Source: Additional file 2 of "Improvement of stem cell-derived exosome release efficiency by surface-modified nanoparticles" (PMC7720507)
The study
The authors make iron-oxide nanoparticles about 100 nm across, coated with the polymers PLGA and PEI so that their surface is positively charged (zeta potential about +35 mV). They add them to cultured mesenchymal stem cells (MSCs; mouse, judging by the mouse microRNAs analysed) and study how the particles interact with the cells, which routes they take, and what happens to the vesicles (exosomes) the cells release.

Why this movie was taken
It accompanies the description of how the cells handle these particles. It is a single panel, with no labels, clock or scale bar. Red is the nanoparticles, which carry the dye Cy5.5. The grey image appears to be transmitted light showing the cells; no organelle marker is visible. The paper uses confocal microscopy for its fluorescence imaging, but does not describe the settings for this movie. The text cites it when discussing 24 h of exposure, but whether the movie spans that time is not stated. Particle dose, frame interval and pixel size are also not given. There are 64 frames of 512 by 512 pixels.

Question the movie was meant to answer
Where are the nanoparticles relative to the cells, and does their number, position or grouping change over time?

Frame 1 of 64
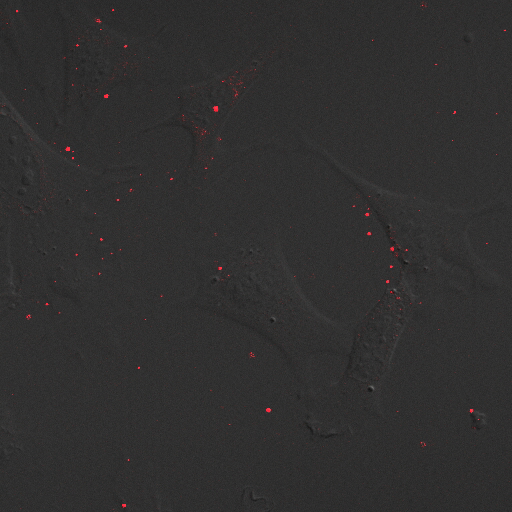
These mesenchymal stem cells are spread thinly on the substrate, with broad sheets and tapering processes, and the experiment asks how they capture and move Cy5.5-labelled particles. A positively charged PEI surface should stick to negatively charged groups on the plasma membrane; in macrophages and cancer cells, PEI-coated iron oxide accumulated on the membrane first and then entered endosomes and lysosomes (PMC5794763). In other cells, motors carry such vesicles along microtubules toward the nucleus. Some endosomes become multivesicular bodies, the source of exosomes, which is why the route matters here.

Exposure has clearly begun, and loading is uneven. The spindle-shaped cell in the upper part of the field holds many fine puncta in two groups flanking a sparser central region, probably the nucleus, as expected for particles already in vesicles. The broad central cell has few. Larger, brighter spots line the concave edge of the right-hand cell and the junction with its narrow, granular neighbour, perhaps bound at the membrane. Others lie between cell bodies, on thin margins, on substrate or in the medium, so part of the dose is not clearly cell-associated. Single 100 nm particles cannot be resolved, so the large spots are probably aggregates. Without a membrane or organelle marker, particles above a cell cannot be separated from those inside; motion may help.

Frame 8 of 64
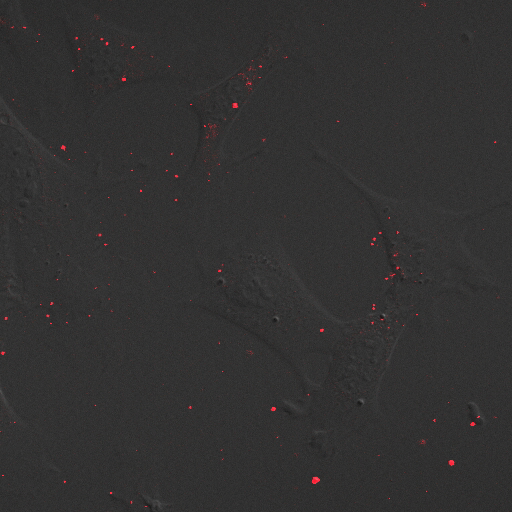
The upper spindle-shaped cell is crawling and carrying its particles with it. It withdraws its side process and straightens as its body shifts away from that side. Both groups of fine puncta and the large spot beside the presumed nucleus shift with the body, still flanking the sparser centre. That strengthens the case that this cargo is bound or internalised, with the fine puncta probably in endosomes or lysosomes, but moving together cannot prove entry. The puncta rearrange within each group, and the fine signal in this cell and the upper-left cell comes to nearly twice its opening level or more. That fits continued loading, though a small focus drift in the first frames could add to it.

The right-hand cell now has more spots over its body just inside the concave margin, consistent with edge-bound particles being drawn inward, though individual spots cannot be followed and its total hardly changes. Its granular neighbour spreads wider, with spots still near their junction.

Between the cells, a few spots persist in place, but many appear or vanish between frames, so those are probably aggregates drifting through the medium.

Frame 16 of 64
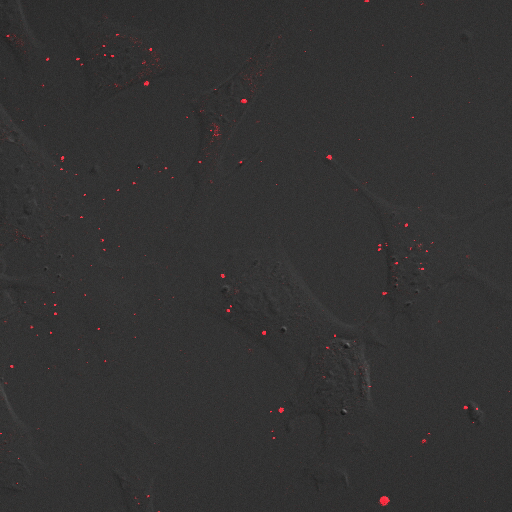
The granular cell is pulling away from its right-hand neighbour. Between frames 8 and 15 it stays linked while its body shifts away. By frame 16 the contact has thinned and parted, and its free side is drawn into a thick ridge, probably by actomyosin contraction as adhesions release. Many of the puncta once crowded at the junction now lie over its body and along that contracted side, so it seems to be taking cargo with it.

In the right-hand cell, the row of spots along the concave edge thins while a looser cluster of large and fine spots builds over the body. Inward movement from the edge could do this, by endocytosis and transport along microtubules or by surface flow, but no spot can be followed inward. Two compact clumps stay just outside the margin, and particles landing on the body directly from the medium would look the same.

The upper-left cell now shows a clearer arc of fine puncta beside its presumed nucleus, resembling perinuclear endosomes, although its total changes little. The spindle cell's far group has dimmed, perhaps through a focus change, so total load cannot be judged from it.

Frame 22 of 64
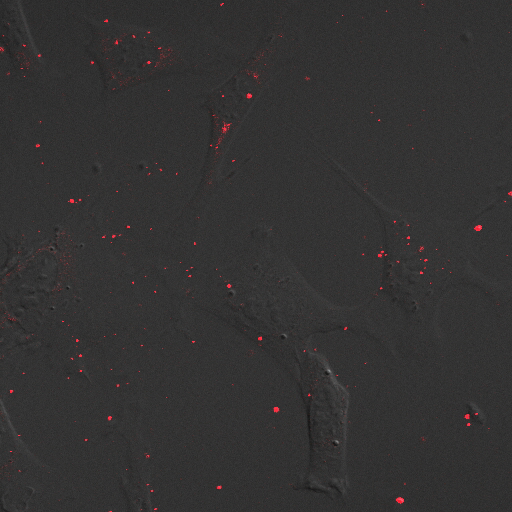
The granular cell is polarising and crawling away from the broad central cell. Its body narrows steadily into a column with a ruffled leading edge at the far end, as expected from actin-driven protrusion in front and actomyosin contraction along the sides. The central cell extends a thin lamella past its withdrawing neighbour toward the right-hand cell.

The puncta lining the granular cell's ridge mostly disappear, and few remain over its body. That weakens my claim that it was carrying off much cargo, though the thicker body may hide some out of focus. The right-hand cell keeps a cluster at its concave margin, so inward movement there is at best slow or partial.

In the spindle cell, puncta below the nucleus form a denser, brighter cluster while the cell's total fine signal stays about level, so this looks like endosomes gathering near the nucleus rather than new load. The far-left cell loses its long slanting margin between frames 20 and 21 and its vesicle-filled body snaps into a thick, rough mass, probably recoiling as adhesions let go. A band of fine puncta borders that body, and spots over the thin, faintly outlined lamella beside it roughly double, so this cell is also collecting particles.

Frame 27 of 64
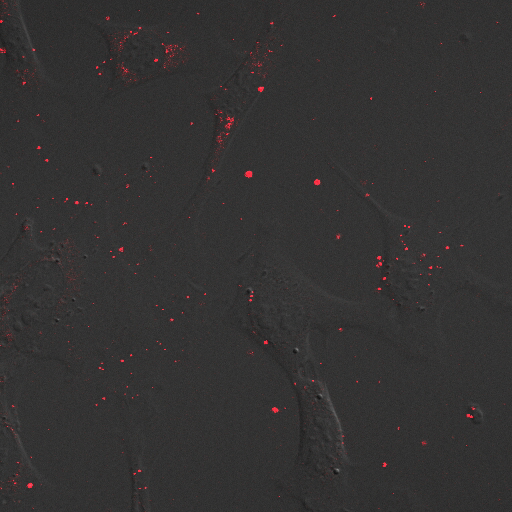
The spindle and upper-left cells keep their cargo beside the nucleus, while the large aggregates between cells come and go from frame to frame. In the upper-left cell, fine puncta build and then sharpen into dense groups around a clear nuclear zone, as expected of late endosomes or lysosomes. The spindle cell's cluster breaks into changing clumps with puncta trailing down its process, probably through vesicle transport, and its far group is bright again, so the earlier dimming was not lasting loss. The sharpest step, between frames 26 and 27, strikes puncta across the whole field at once, so focus probably contributes; the slower rise in the upper-left cell from frame 22 to 25 fits added load. The spindle cell's large spot shifts from beside the nucleus to the cell margin, so it may still be on the surface.

The granular cell's ruffle flattens into a thin lamella, suggesting protrusion has re-adhered. The central cell withdraws its far side and moves toward the right-hand cell, keeping edge spots with it; that neighbour still holds its margin cluster. The far-left cell looks smoother and sends up a blunt protrusion, keeping its band of fine puncta beside the body, so any retraction there was brief.

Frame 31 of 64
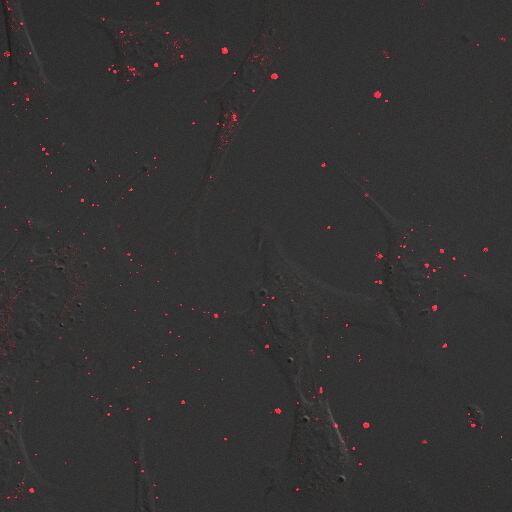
The central cell is polarising: it pulls in its far side, leaving a thin process dotted with puncta, while a sharp tip with flickering ruffles grows from its upper edge. The granular cell broadens at its leading end, and the neck joining the two draws out into thin strands, probably under tension from opposed crawling.

A large aggregate appears over the right-hand cell at frame 29 and stays in nearly the same place, unlike drifting ones that relocate every frame. This is probably capture by the cationic coating, though it does not show entry. The clump at that cell's concave edge lies just outside the visible margin and remains there, further weakening my case for inward transport; it may be held on thin membrane or substrate.

The spindle cell advances with its endosome-like cluster, while its large spot moves steadily along the margin, consistent with surface attachment. Fine puncta dim in the upper-left cell, but fluctuating focus prevents reading this as lost cargo.

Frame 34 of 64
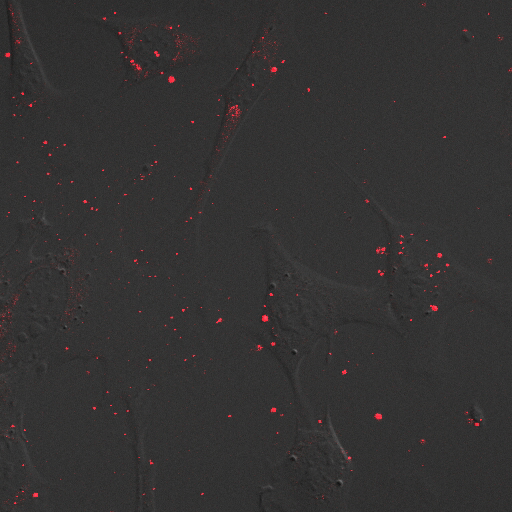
The central cell is completing its rear withdrawal as it and the granular cell keep separating. Its puncta-dotted side process retracts, leaving a straighter edge by frame 34, while a bright spot near the former tip stays almost in place. That particle was probably stuck to the substrate or to retraction fibres, so I would not count such edge cargo as internalised. Of the strands joining the two cells, one now seems parted, with a short stump on each cell; the other thickens into a tail still reaching the granular cell. That cell rounds up and pushes ruffles out to one side, carrying few visible puncta.

In the spindle cell, puncta stay concentrated beside the nucleus, with others along the process, as expected of endosomes on microtubules. Fine puncta are clear again in the upper-left cell, so the previous dimming was not lasting loss. The right-hand cell keeps its edge clump and captured aggregate, with no visible inward movement.

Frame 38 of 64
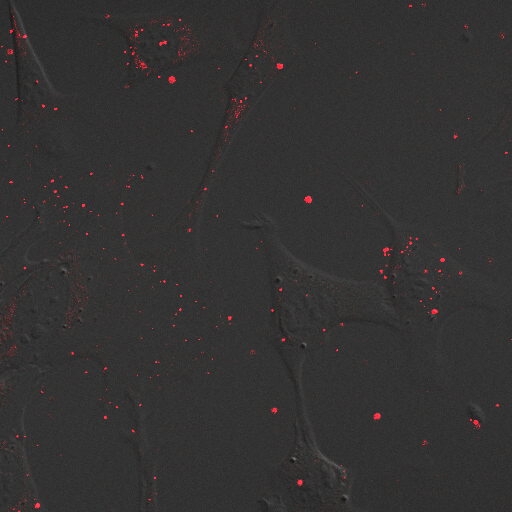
The granular cell stays tied to the central cell by a single tail. The severed stumps noted before are gone by frame 35, and the granular body pulls out into a teardrop around the tail, as expected if actomyosin tension now bears on one remaining attachment. From frame 36 a bright aggregate holds its place over this cell, probably newly captured from the medium. By contrast, the large spot seen at the central cell's margin in frame 34 is gone by 35; present for one frame only, it was probably drifting past rather than bound. The central cell's upper tip fans into ruffles.

At the right-hand cell, the edge clump shifts gradually along with the margin while nearby off-cell spots stay put. That favours attachment to thin membrane over substrate, which I had left open, but still shows no inward transport. Faint fine puncta appear just inside this edge from frame 36, possibly endosomes coming into focus.

The spindle and upper-left cells keep their perinuclear cargo; the spindle's cluster stretches along its process, consistent with vesicle transport. Fine puncta also keep increasing in bands beside the far-left cell's nucleus and over its thin lamella.

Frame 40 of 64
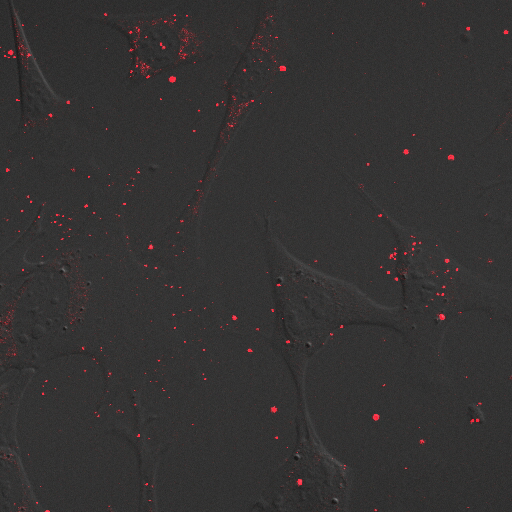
The central cell is losing protrusions on two sides. The ruffles fanning from its upper tip fold into a thick, curled lobe by frame 39 and are gone by frame 40, leaving a thin spike, as expected when a lamella fails to adhere and is pulled back. Its arm toward the right-hand cell also narrows from a broad sheet to a taper, exposing more of that neighbour's margin, probably through contraction. The tail to the granular cell holds.

The right-hand cell shifts slightly away from the central cell, and its captured aggregate, body spots and edge clump shift with it, while two large off-cell aggregates stay fixed. This supports attachment to the cell. The fine puncta just inside its edge persist and move along too, so they are probably endosomes, though inward transport is still not shown.

Cargo beside the upper-left cell's nucleus sharpens into dense groups, and the spindle's far group brightens. Single-frame swings can come from focus, but fine signal in both cells now stands at roughly three to four times its opening level, and more over the far-left cell's lamella, while long-lasting large aggregates have brightened far less. The cells are therefore still gaining visible particles.

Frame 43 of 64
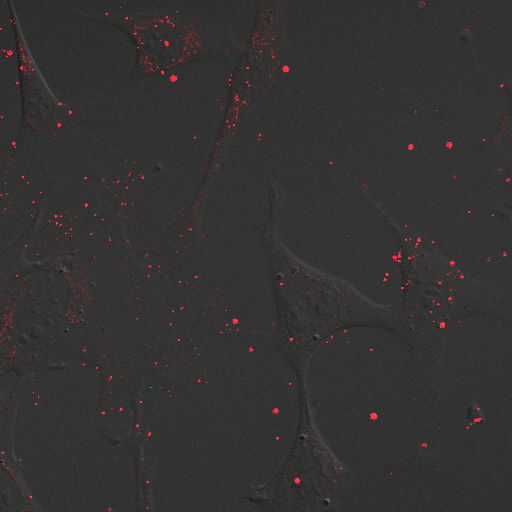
The central cell regrows a protrusion where its ruffled lobe collapsed. The remaining spike lengthens upward with a small changing tip, briefly forked at frame 42, as expected if actin assembly restarts there. Its arm toward the right-hand cell becomes blunter, while the tail to the granular cell holds. The granular cell pushes a new ruffle out to one side, with its captured aggregate still in place.

The right-hand cell slides along its concave edge with its captured aggregate. One outlying spot closes the gap to the margin and the edge clump draws slightly nearer. This modestly supports inward pull, but neither clearly crosses the edge, so it does not show uptake.

Two large aggregates beyond this cell creep gradually, so not every off-cell spot is fixed or freely drifting; some may ride membrane too thin to see. The spindle and upper-left cells keep their perinuclear puncta, with no clear gain in load.

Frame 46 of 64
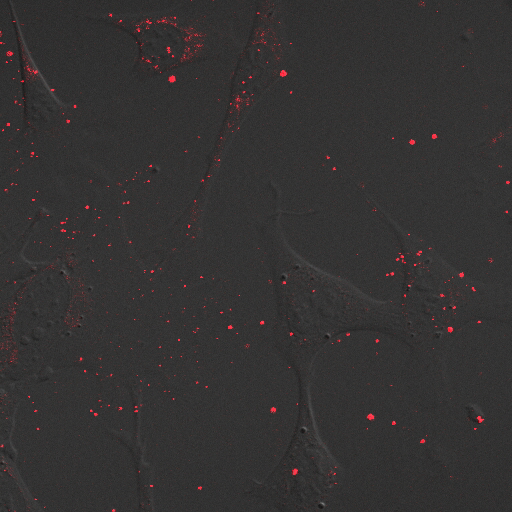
The central cell still cannot stabilise its upper protrusion. The tip broadens into ruffles at frame 44 and curls back into a short hook at 45. By 46 it is a thin spike with a fine side branch toward the right-hand cell, as expected when actin keeps assembling but adhesions do not hold. The granular cell likewise withdraws most of its side ruffle, while its tail holds.

The granular cell's captured aggregate moves steadily toward the tail, even relative to puncta along the cell's side. Rearward actin flow carrying membrane-bound cargo could explain this, though a droplet in the nearby cell body shifts the same way, so stretching of the cell may be enough.

At the right-hand cell's concave edge, the clump now almost touches the margin and the outlying pair draws nearer. This strengthens the case for inward pull, but a shifting margin could contribute and entry is still not shown.

The spindle cell's large spot stops advancing and slips slightly back, still on its margin, consistent with surface attachment. Perinuclear puncta stay in place in the spindle and upper-left cells, without clear net gain over these frames.

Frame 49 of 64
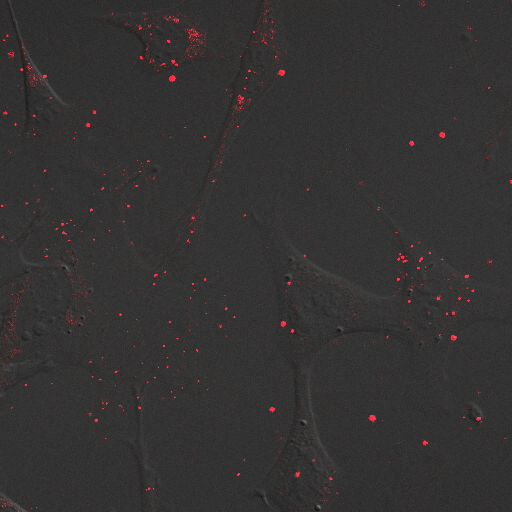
Adhesion release reshapes the lower left: between frames 47 and 48 a process from the lowest cell suddenly withdraws, and a thick ridge appears along the underside of the far-left cell. A connection under tension probably let go and both sides recoiled, though the break itself is not seen.

The central cell's upper spike loses its side branch by frame 47 and then fades, while a short new process sprouts nearby, so protrusion there remains unstable. From frame 47 a large aggregate holds beside this cell's far margin, probably newly captured.

In the granular cell, the captured aggregate stops moving toward the tail and drifts slightly back, which weakens my suggestion of steady rearward actin flow. At the right-hand cell, the outlying pair is replaced by one spot nearer the margin, but the main clump stays put; inward pull is still modestly supported, entry unproven.

The upper-left cell's perinuclear cargo looks denser on one side, within its earlier fluctuations.

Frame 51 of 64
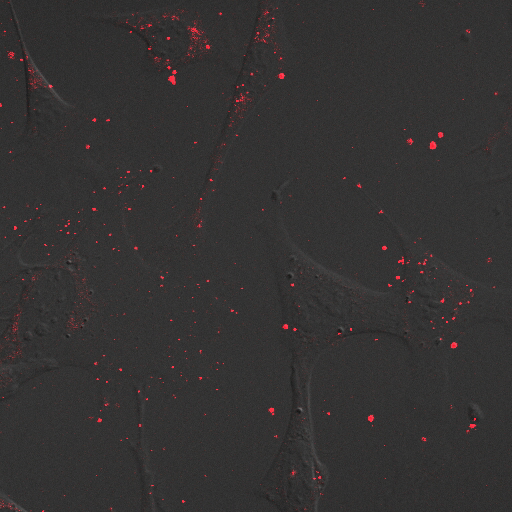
The granular cell contracts sideways into a narrower column. Its lower foot on the side facing the spindle cell withdraws by frame 50. By frame 51 the opposite flank becomes a thick ridge with a small bulge, holding several bright puncta, probably as adhesions release and actomyosin tension gathers the edge. The captured aggregate stays over the body but dims, perhaps as the thickening cell carries it out of focus. The tail to the central cell holds. That cell rebuilds its upper protrusion as a blunt process, then a knob with a thin side spike, so actin assembly there is still unstable.

The right-hand cell keeps spots strung along its thin upper process with little net travel, suggesting attachment. Its edge clump also stays put while new spots appear outside the margin, adding no evidence for uptake. Its captured aggregate moves slightly farther than nearby body spots, so it may be sliding on the surface.

The spindle and upper-left cells keep their perinuclear cargo, without clear net gain.

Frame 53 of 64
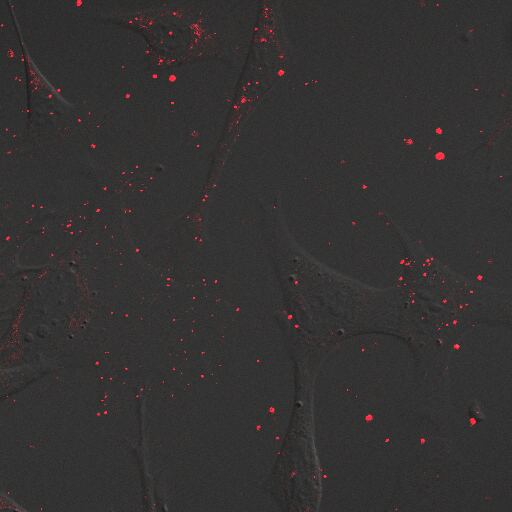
The central cell gives up its upper protrusion again: the knob folds into a narrow lobe with a spike at frame 52 and is gone by 53, leaving only a faint, thin outline. Meanwhile a thin flap appears along its far margin, so actin-driven protrusion may be shifting there. The aggregate at that margin moves upward more than its smaller companion and now seems to lie over the flap. The flap could have spread under or carried it, so this supports membrane contact, not entry.

The granular cell draws in its side bulge by frame 52 and smooths that flank. Some puncta remain at or just outside the edge, so that cargo was probably surface-bound or left on the substrate. The tail and captured aggregate hold.

The right-hand cell's edge clump barely moves, adding no support for uptake. One large off-cell aggregate beyond it jumps once, then stays put, suggesting loose tethering. The upper-left and spindle cells keep their perinuclear cargo, though the spindle's cluster looks looser, within earlier fluctuations.

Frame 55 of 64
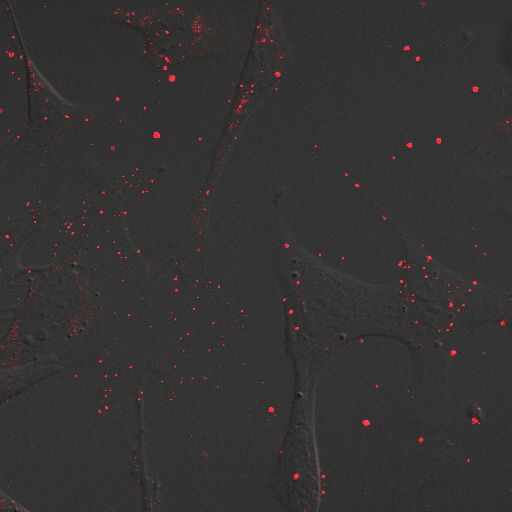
The central cell's new flap fails to spread: by frame 54 its far margin has gathered into a thick ridge that persists in 55, as expected when weakly attached lamella is pulled back by actomyosin contraction. The two aggregates there barely move as the flap folds, so they are more likely held on the cell body's surface or inside it than riding the flap, as I had suggested. A thin spike returns at the upper tip. Fine parallel lines sharpen across the arm toward the right-hand cell, perhaps stress fibres or membrane wrinkles under tension.

The granular cell's captured aggregate brightens again, so its earlier dimming was probably defocus. Several puncta line that cell's outer flank while its tail holds.

On the right-hand cell's thin process, one spot creeps outward and another slightly toward the body, so there is no common inward transport. The edge clump stays put, while the cell's opposite side bows into a concave margin. Perinuclear cargo persists in the spindle cell, whose cluster tightens again, and in the upper-left cell.

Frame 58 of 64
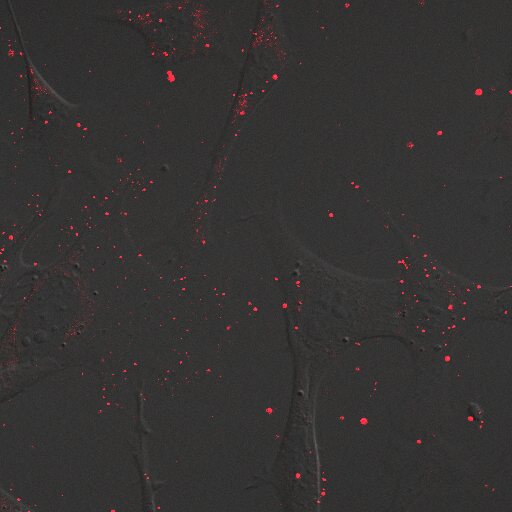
The central cell keeps probing from its upper tip without establishing a lasting protrusion. Its spike becomes more distinct at frame 56, bends into a side branch at 57, and is a faint, thin fork by 58, consistent with actin assembly without firm adhesion. The granular cell begins extending a thin process toward the spindle cell's side, while its tail and captured aggregate hold.

At the central cell's far margin, the larger aggregate creeps outward to just beyond the ridge while its companion stays put. I should correct my last note: the larger one is probably on the surface or on thin membrane, not inside the body.

The large aggregate below the upper-left cell stays fixed as that cell drifts away from it, so it is probably stuck to the substrate. A second spot beside it touches it at frame 58, but they also touched at frame 54 and were apart at 55, so this is contact or overlap rather than fusion. In the spindle cell, puncta become clearer along the far process, consistent with endosome transport or focus, while its large spot slips along the margin and partly back, ending almost where it began. The right-hand cell's edge clump again shows no inward movement.

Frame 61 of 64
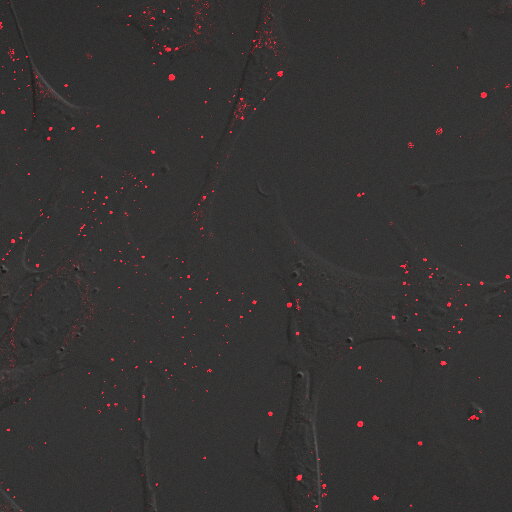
Thin protrusion continues at several cell margins. A neighbouring cell sends a narrow process inward from beyond the right-hand cell; it sharpens at frame 60 and ends in a blunt knob by 61, as expected of a growing or ruffling tip. The central cell's upper tip shows only short fragments at frame 59, regrows a forked spike at 60 and bends it into a hook at 61, while a small flap appears at the tail's base. The granular cell's process toward the spindle cell broadens into a foot, then shows a folded edge, while its tail and captured aggregate hold.

A bright aggregate appears at frame 59 over the central cell's arm, beside the right-hand cell, and remains there, probably newly captured. The one at the central cell's far margin creeps back toward the body, consistent with surface attachment. The possible cluster below the upper-left cell is a single round spot again, so I would not count it as lasting aggregation. The edge clump still does not enter; perinuclear cargo persists.

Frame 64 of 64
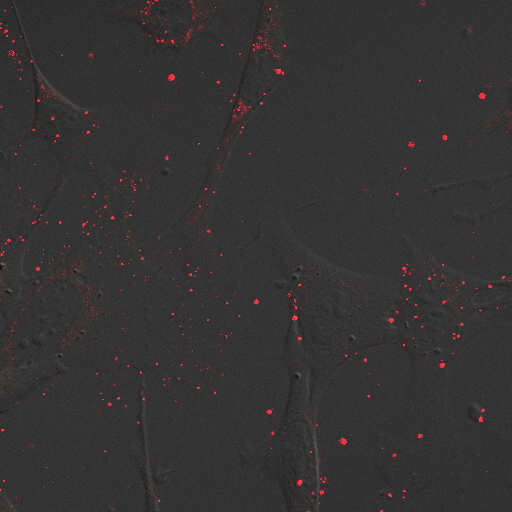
The cells keep reshaping their edges while most loaded particles stay with them. The central cell's upper hook becomes a forked flap at frame 62 and then only a fine strand beside faint outlines. The flap at its tail's base and the granular cell's foot are also lost. The neighbour's knobbed process thins and shortens, as expected when protrusions fail to adhere.

At the central cell's far margin, the large aggregate slides toward the tail, farther than its smaller companion. This fits surface-bound cargo moved by cortical or membrane flow, though margin movement contributes. Aggregates over the arm and the granular cell hold, whereas a large one between cells shifts back and forth, probably loosely tethered.

The upper-left cell is leaving the field with puncta still around its nuclear zone, and the spindle cell's remain clustered, probably in endosomes or lysosomes. Overall, the movie shows capture, co-migration with cells, regrouping and a sustained rise in visible particles: about four times the opening signal across the field, with gains in the spindle, upper-left and right-hand cells and most strongly over the far-left cell's lamella. Some fine cargo was present at the start. Membrane crossing is not seen, so how much of the gain is internal is unknown.

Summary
Mesenchymal stem cells crawl by extending actin-rich edges and contracting their rears, while membrane and endosomes move attached particles. In macrophages and cancer cells, PEI-coated iron oxide gathers on the membrane and then enters endosomes and lysosomes (PMC5794763). No clock is shown, so times are frame numbers.

Fine cargo was already present at frame 1 in the spindle cell, and it stayed on either side of the nucleus as that cell crawled. A similar arc sharpened in the upper-left cell by frames 16–27, and bands of fine puncta bordered the far-left cell's nucleus from frame 21. The granular cell parted from the right-hand cell by frame 16 and stayed tailed to the central cell from about frame 34. Aggregates were captured by the right-hand cell (frame 29), the granular cell (36) and the central cell's arm (59). They stayed bound, though the right-hand cell's slid gradually along its surface toward a thin process.

Visible particle signal rose steadily about fourfold across the field. Fine signal rose about three- to fourfold in the spindle and upper-left cells and nearly threefold over the right-hand cell.

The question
Largely answered. Particles lie beside nuclei as fine puncta, at cell margins and over cell bodies as larger spots, and between cells. Their visible number increases: spots over the far-left cell's thin lamella grow from about 15 to 90, against about 5 to 15 in a similar-sized, sparsely covered area. Persistent large aggregates brighten far less, so a change in brightness settings cannot explain the rise. Focus adds frame-to-frame swings, including a step at frame 27. Positions change through cell migration (8–64) and sliding along margins (spindle cell 22–40; central cell 51–64). At the right-hand cell's concave edge, a clump closes most of its gap to the margin between frames 42 and 46 and then stays there. Grouping changes in the spindle cell's cluster (16–27, 53–55), but two aggregates that touch at frames 51–58 separate again, so lasting fusion is not shown. Without a membrane marker or depth information, entry, endosomes and exosome release remain unproven.

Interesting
1. The central and granular cells carry few fine puncta throughout, while the spindle, upper-left and far-left cells are rich in them. Uptake capacity, surface charge or cell-cycle state may differ. The difference is fairly sure, the cause unknown. Test: measure per-cell load in z-stacks alongside surface-glycan and cell-cycle markers.

2. The far-left cell gains particles in two forms: fine bands beside its nucleus and scattered spots over a broad, faintly outlined lamella. The spots mostly keep their places between frames, and the sparse control area gains far fewer, so capture by membrane is likelier than settling on substrate. The lamella may capture particles faster than it carries them inward. High confidence in the accumulation, low in the transport explanation. Test: a membrane dye, cell-free wells as control, and faster imaging for tracking.

3. Large aggregates stay at margins for long periods: the right-hand cell's edge clump (about 10–64) and the spindle cell's large spot (27–64). Size may block endocytosis, although agglomerated silica entered Caco-2 cells readily, with macropinocytosis predominating (PMC5485545), so tight surface binding is an alternative. Moderate confidence. Test: quench external dye or wash with heparin, and compare size-sorted particles.

